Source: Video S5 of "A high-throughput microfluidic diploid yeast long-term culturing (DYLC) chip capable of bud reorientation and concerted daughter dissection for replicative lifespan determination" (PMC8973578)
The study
The authors built a chip with 1100 "leaky bowl"-shaped traps, each made of two facing PDMS pillars with a wide opening upstream and a narrow orifice downstream. Single diploid budding yeast (Saccharomyces cerevisiae, strain BY4743) are held there under continuous medium flow and imaged to study replicative ageing. Diploid cells can form new buds next to or opposite the previous bud site.

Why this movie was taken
It follows one cell in one trap over a long culture. Bright-field imaging, no fluorescent marker, single panel. The two pillars are the outlined shapes above and below the cell; the wide opening is on the left and the orifice on the right, so flow should run left to right (inferred from the trap design). One frame every 10 min, 207 frames, clock printed as hours:minutes from 00:00 to 34:20. Culture at 30 °C. Scale bar 5 µm.

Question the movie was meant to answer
What happens over time to a trapped mother cell and to the buds it makes, where do the buds lie relative to the trap, and does this change as the cell ages?

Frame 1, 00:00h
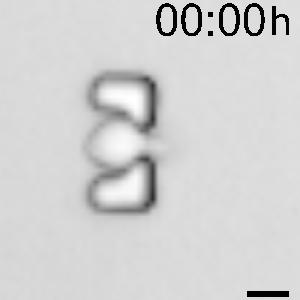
A single diploid budding yeast sits in the trap, apparently without a separate bud, and the movie will follow its successive divisions. In each cycle a budding yeast polarises its actin and secretory machinery, built around Cdc42, to one cortical site. A bud grows there, receives a nucleus through the neck, and separates after cytokinesis, while the mother keeps her own wall. Landmark proteins left at the poles let diploids choose the next site beside the previous bud or at the opposite end. A mother makes a limited number of daughters, and in other work ageing mothers enlarge and their cycles slow before death.

Here the flow should press the mother against the pillars, while her choice of pole decides whether a daughter grows through the orifice or into the upstream opening. Drag should then carry detached daughters away, leaving the mother to be followed.

The cell is round, about 6.5 µm across, and seated against both pillars, too wide for the roughly 3 µm orifice. No bud is visible upstream. A faint pale extension lies in the orifice; it could be a small bud or light refracted by the cell, and later growth would tell. Her age is unknown, and this frame cannot show whether she is cycling.

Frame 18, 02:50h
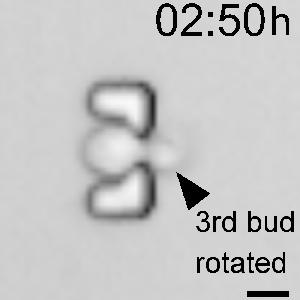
The mother is cycling quickly, starting three successive buds about 70 min apart, and her third bud shows that she can be turned in the trap. The pale extension at 00:00 was the young first bud: it is marked in the orifice at 00:10 and lengthens to roughly 8 by 5 µm by 01:20, so the narrow orifice does not block growth.

A second bud is then marked beside its neck while the first daughter is still in place. Yeast normally rebud only after division, so cytokinesis was probably complete and the septum not yet digested. That placement fits reuse of the same pole, guided by cortical landmarks. The first daughter is gone by 01:40, presumably swept off by flow, and the second grows until 02:30.

The authors mark the third bud at her upstream edge at 02:30, where it is barely resolved. Ten minutes later the second daughter is gone and a small bud sits in the orifice, labelled "rotated". In a companion movie from the same chip, loss of the downstream daughter lets a mother swing almost at once, bringing a small upstream bud to the orifice; drag on the bud is the likely cause, although the swing falls between frames here. She therefore probably switched ends, and a bud first seen in a newly emptied orifice need not have started there. The mother has changed little in size.

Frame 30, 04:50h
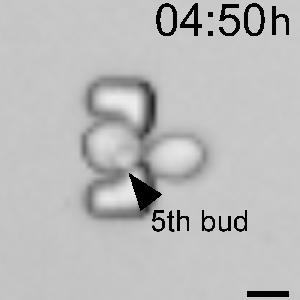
The mother finishes her third and fourth buds and starts a fifth, with new buds 80 and then 60 min apart and no sign of slowing. The third bud enlarges outside the orifice until 03:40 and is gone by 03:50, when the small fourth bud occupies the same opening. It reaches about 7 by 5 µm within an hour while the mother stays about 6.5 to 7 µm across, as expected if secretion is directed mainly into the bud.

The fourth is first seen only once the orifice has emptied, so it may have grown there, beside the third bud's neck, or been turned there like the third; its pole stays open.

At 04:50 the fifth bud is marked as a small round patch overlapping her downstream edge, beside the fourth daughter, which is still in place. In other work, Rga1 keeps Cdc42 inactive at the old division site, so the next bud forms outside it (PMC3577668). The patch could still be a vacuole; growth would settle that.

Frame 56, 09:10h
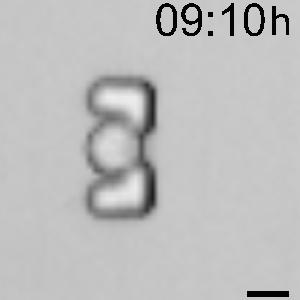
The mother keeps dividing about every 70 min, and from 06:00 her buds alternate between her two ends. At 05:00 the fourth daughter is gone and a small bud, marked as the rotated fifth, sits in the orifice. The earlier patch was therefore a bud, and the mother probably turned again as her daughter left. The sixth is marked upstream at 06:00 and grows beside one pillar. The seventh appears in the orifice at 07:00 and is about 6 by 5 µm by 07:40. The eighth is marked upstream at 08:10, toward the other pillar, while the seventh is still attached.

That overlap makes the eighth the clearest change of end so far. It fits the diploid bipolar pattern, in which Bud8 and Bud9 mark opposite poles (PMC3577668). The sixth stayed upstream although the orifice was empty, so flow does not always turn her, perhaps because the bud lodged against the pillar. The upstream daughters are also lost, by 07:00 and 09:10, probably carried around the pillars after separation.

At 09:10 she shows no bud, probably a brief G1. She lies as an ellipse of about 7.5 by 6 µm across the trap at 06:50 and 09:00 but looks round and about 6.5 µm at 09:10. Turning can explain these changes of outline, so they are not evidence of ageing.

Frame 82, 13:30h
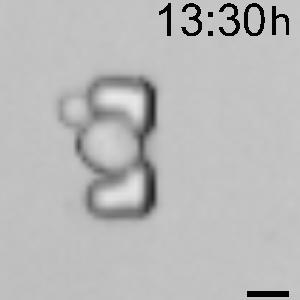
The mother keeps dividing every 70 min, making three successive daughters through the orifice before switching to her upstream end. The ninth bud is marked at 09:20 and is about 6 by 5 µm by 09:50, so at 09:10 she was at the very end of G1. The tenth (10:30) and eleventh (11:40) are each marked at her downstream edge while the previous daughter is still in place. That run therefore probably reflects repeated choice of one end rather than turning, which bipolar diploids allow.

The tenth and eleventh daughters each grow a small bud at the far tip, by 11:40 and 12:40, where Bud8 is known to favour a diploid daughter's first bud. Each appears within about 10 min of the mother's own next bud. In other work, small daughters spend longer in G1; these, about 8 µm long, are probably large enough to enter the next cycle with their mother. They had probably finished cytokinesis but not septum digestion.

The twelfth bud is marked upstream at 12:50, with the eleventh daughter still attached. That daughter and her bud are gone by 13:00, and the twelfth reaches about 3.5 µm by 13:30 without being turned into the orifice. The mother now measures about 7.5 µm and bulges upstream, but she looked about 7 µm long at 12:40 and had reached 7.5 µm as early as 05:40, so orientation may explain this.

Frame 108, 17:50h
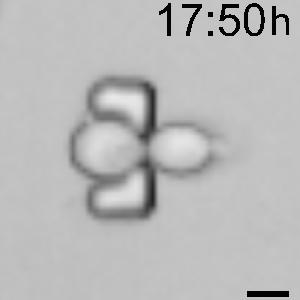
The mother still divides without lasting slowing, finishing her upstream daughter and then making three in a row through the orifice, at intervals of 90, 60 and 70 min. The twelfth bud reaches about 6 µm by 14:10. At 14:20 the thirteenth is marked between the mother and the orifice while she sits displaced upstream, so the bud, growing in the confined space, has probably pushed her off her seat. By 14:30 it protrudes through the orifice, and by 14:40 she is seated again and the twelfth daughter is gone. Because the twelfth was still attached upstream, the thirteenth is a clear change of end.

The fourteenth is marked beside the thirteenth's neck at 15:20, fitting reuse of that end. The fifteenth appears in the orifice at 16:30 as the fourteenth leaves, so turning cannot be excluded for it.

The twelfth carries a small bud of her own at 14:30, the thirteenth from 15:20, and the fourteenth and fifteenth show small tip projections at 16:20 and 17:50. Budding before detachment is thus routine, with downstream daughters starting close to the mother's own next bud. Daughters now reach about 8 by 6 µm; in other work, those born large pass Start sooner.

The mother is now about 8.5 by 7 µm and has stayed longer along the trap since about 15:00, a more lasting enlargement consistent with ageing.

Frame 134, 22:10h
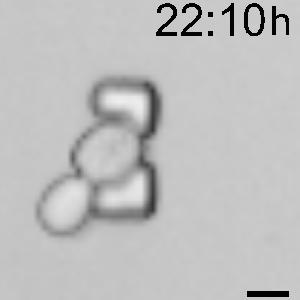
The mother still buds every 70 to 80 min after her sixteenth, now mostly switching ends. The sixteenth is marked upstream at 18:00 while the fifteenth daughter still fills the orifice and her tip projection grows into a bud nearly her own size, confirming that she budded before leaving. The sixteenth is lost by 19:10, when the 17th is marked at the mother's downstream edge beside that older daughter; it is about 7 µm long by 19:30. The 17th daughter starts a tip bud at 20:20, ten minutes before the 18th is marked upstream, so mother and daughter again enter the next cycle together.

At 21:10 a second cell about 6 µm long suddenly lies beside the 18th, too large to have grown in ten minutes. It probably arrived with the flow, and both are gone by 21:20, perhaps because the collision helped dislodge the daughter.

The 19th is marked as a small bud upstream at 21:40, beside the other pillar, and reaches 7.5 by 6 µm within 30 min, so polarised secretion is still vigorous. It stays upstream although the orifice is empty. The mother's long axis points toward it, as expected for a polar bud.

She looked rounder, about 7.5 µm, at 21:30 and is again about 8.5 by 7 µm. An ellipsoid turning could explain this, so the earlier enlargement may partly reflect orientation.

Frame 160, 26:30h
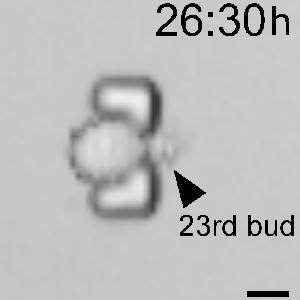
The mother still buds through her 23rd bud at intervals of 60, 70, 70 and then 90 min. The 20th is marked at 22:40 as a small patch at her upstream edge, just as the 19th daughter leaves, and grows beside the same pillar, so she probably reused a site next to the last one. It is gone by 23:40. The 21st then appears small in the orifice at 23:50 and lengthens steadily to nearly 8 µm by 24:20, so growth alone explains its size.

By 25:00 that daughter is about 10 µm long with a narrow tip, probably starting her own bud, while the 22nd emerges upstream, a change of end seen with both buds present. The 22nd reaches about 8 by 5 µm by 25:50, so secretion into buds still looks vigorous. It is gone by 26:00, and she shows no bud for three frames before the 23rd appears in the orifice at 26:30, though a bud starting inside the opening could be hidden.

The mother varies between about 7.5 and 9 µm along the trap. Her beaded outline at 26:30 could be bud scars or an imaging effect, so neither change establishes decline.

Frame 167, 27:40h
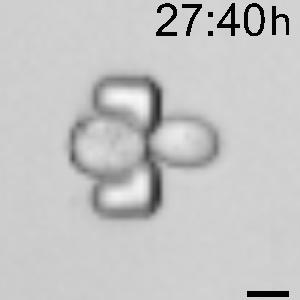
The mother completes most of the growth of her 23rd daughter through the orifice, so she can still polarise secretion and supply wall material quickly at this replicative age. The bud lengthens from about 3.5 to 7 µm within 20 minutes, slows, and levels off near 8 by 6 µm by 27:20, while the mother stays about 9 µm long. In other work, growth slows as the polarity machinery leaves the bud cortex and is redirected to the neck for cytokinesis; the plateau probably marks that late-mitotic phase, but neither nuclei nor septum are visible.

The daughter swings from tilted to nearly in line with the trap by 27:30, perhaps because the connection loosened or the pair shifted in the flow. She remains at the orifice, without a tip bud.

No 24th bud is visible 70 minutes after the 23rd was marked, too short a wait to show slowing. The mother's smoother outline from 26:40 makes defocus likelier than bud scars for the earlier beading.

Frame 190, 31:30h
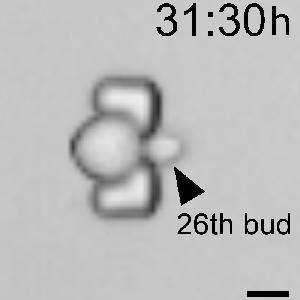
The mother is probably slowing for the first time. Her 24th bud is marked at 27:50, her 25th at 29:30 and her 26th at 31:30, so the last three intervals are 80, 100 and 120 min, against an average of about 70 before. The older daughter and the orifice could have hidden early growth of the 26th, already about 4 µm long when first seen, so the last interval is an upper estimate. In other work, a fairly abrupt slowing of the cycle marks entry into senescence (PMC9444243).

Bud growth stays vigorous: the 24th goes from invisible to about 8 µm long within 40 minutes and is gone by 29:00, and the 25th reaches about 9 by 6 µm before leaving by 31:00. Both arise upstream beside the same pillar while the 23rd daughter is at the orifice, fitting reuse of one pole.

The 23rd daughter stays there for nearly five hours, perhaps because septum digestion was slow or no new bud displaced her, and makes three buds of her own. The first starts at her far tip at 28:00 and is lost by 29:20, when a second small bud is already at that end; this is lost by 30:20. She then tilts, and a third grows from her end nearer the orifice from 30:30. She therefore also seems to use both poles, while her cycles take about 70 to 80 min as her mother's lengthen. All are gone by 31:30, leaving the 26th in the orifice. The mother looks rounder, about 8.5 µm across.

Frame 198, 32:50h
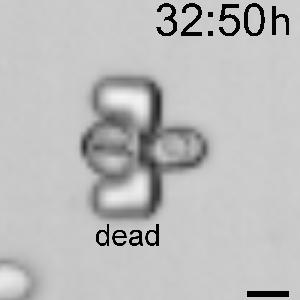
The mother dies abruptly while still carrying her 26th bud, ending her observed life at 26 buds. Mother and bud look intact at 32:40. Ten minutes later, she has shrunk from about 8.5 to 6.5 by 7 µm, the bud has narrowed, and both interiors are dark and structured. This fits plasma membrane failure with loss of turgor and cytosol, leaving the wall to recoil around condensed remains; the dark band across her could be a wall fold. A neighbouring cell stays bright, arguing against a focus change or general culture failure.

Their simultaneous collapse suggests a still-open neck and shared cytoplasm, so cytokinesis was probably incomplete, although the neck is hidden.

This last bud took about 70 minutes to lengthen from roughly 4 to 7 µm; the 23rd took 20 minutes for similar growth. That supports late slowing of secretion or wall synthesis. Ageing-related failure is likely, but the primary defect is invisible, and stress from the trap cannot be excluded.

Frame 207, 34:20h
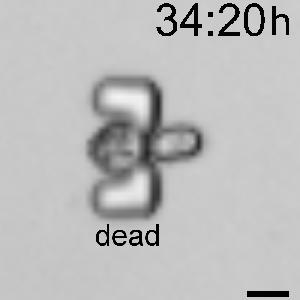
The dead mother and bud undergo a second, smaller collapse between 33:00 and 33:10, then change little. She shrinks to roughly 6 µm across and the bud to about 6 by 4 µm, both with granular interiors, fitting further leakage and condensation of contents after the membranes failed. That they shrink together again supports shared cytoplasm, though a common external stress could do the same. The dark band across her breaks up in this step, so condensed contents or a vacuole boundary is now as likely as my earlier wall fold. The walls outlast the cytoplasm and still hold the pair against the flow; no new bud appears, confirming the end of division.

Her 26 observed buds are a minimum lifespan, since her starting age is unknown. Counted where each was first marked, 4 of the first 15 buds lay upstream, against 7 of the last 11. One cell gives too few buds to exclude chance. The rise may reflect bud-site choice changing with age, but a larger mother that flow turns less easily would leave more buds upstream too; both marked rotations came in the first five hours.

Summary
A diploid yeast mother repeatedly polarises growth to one cortical site, builds and releases a daughter, and keeps her own wall while her replicative age rises. The trap holds her against the flow, which presumably carries separated daughters away. She made 26 buds, marked between 00:10 and 31:30, first about every 70 minutes (60–90). Buds arose at both ends, sometimes alternating and sometimes in runs at one end, as bipolar budding allows. The third, marked upstream at 02:30, and the fifth, marked beside the fourth at 04:50, lay in the orifice ten minutes later, labelled "rotated". From 06:00 no marked upstream bud was carried to the orifice, even when the orifice was empty. She lengthened from about 6.5–7 µm to 8.5–9.5 µm along the trap, mostly after about 15:00, although an ellipsoid turning explains part of the variation. Bud growth stayed vigorous through the 25th, but the last three intervals were 80, 100 and 120 minutes. At 32:50 she and her 26th bud collapsed together, fitting membrane failure and loss of turgor. They shrank further by 33:10, and the walls still held the remains in place at 34:20.

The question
The movie answers this partly. It clearly shows one mother held through 26 buds to death, with other daughters lost from the trap; her last bud died attached. Buds arose downstream at the orifice (01:20, 10:30, 11:40, 15:20) and upstream (08:10, 12:50, 18:00, 20:30, 27:50). The choice of end is most secure at these times, when an older daughter was still in place. Counted where first marked, upstream buds rose from 4 of the first 15 to 7 of the last 11, too few to exclude chance. From one bud to the next she changed ends 8 times in the first 14 steps and 8 in the last 11, so more switching with age is only weakly supported. A larger mother that drag can no longer turn would also leave more buds upstream. One cell of unknown starting age cannot separate these.

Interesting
1. Many daughters budded while still attached, mostly at the far tip, and downstream ones did so within about 10 minutes of the mother's own next bud (11:40, 12:50, 15:20, 18:00, 20:30). The 23rd stayed nearly five hours and made three buds. Daughters usually need a longer G1; these were born large, which probably removed that delay. The timing is fairly sure, the cause is not. Whi5 localisation in mother–daughter pairs, with daughter volume at birth, would test it; a septin marker and a plasma-membrane reporter would show whether only septum digestion lagged.

2. The 26th bud took about 70 minutes for growth the 23rd made in about 20 and other downstream buds in roughly 20–40, just before death. Failing secretion or wall synthesis could be an early sign of terminal decline. Confidence is low, from one bud. Tracking Sec4 and bud volume across many mothers would test it.

3. Mother and bud collapsed within the same 10 minutes and shrank again together. An open neck with shared cytoplasm is plausible, but a common stress is possible. Photobleaching cytosolic GFP in one compartment would test exchange, and propidium iodide would time membrane failure.

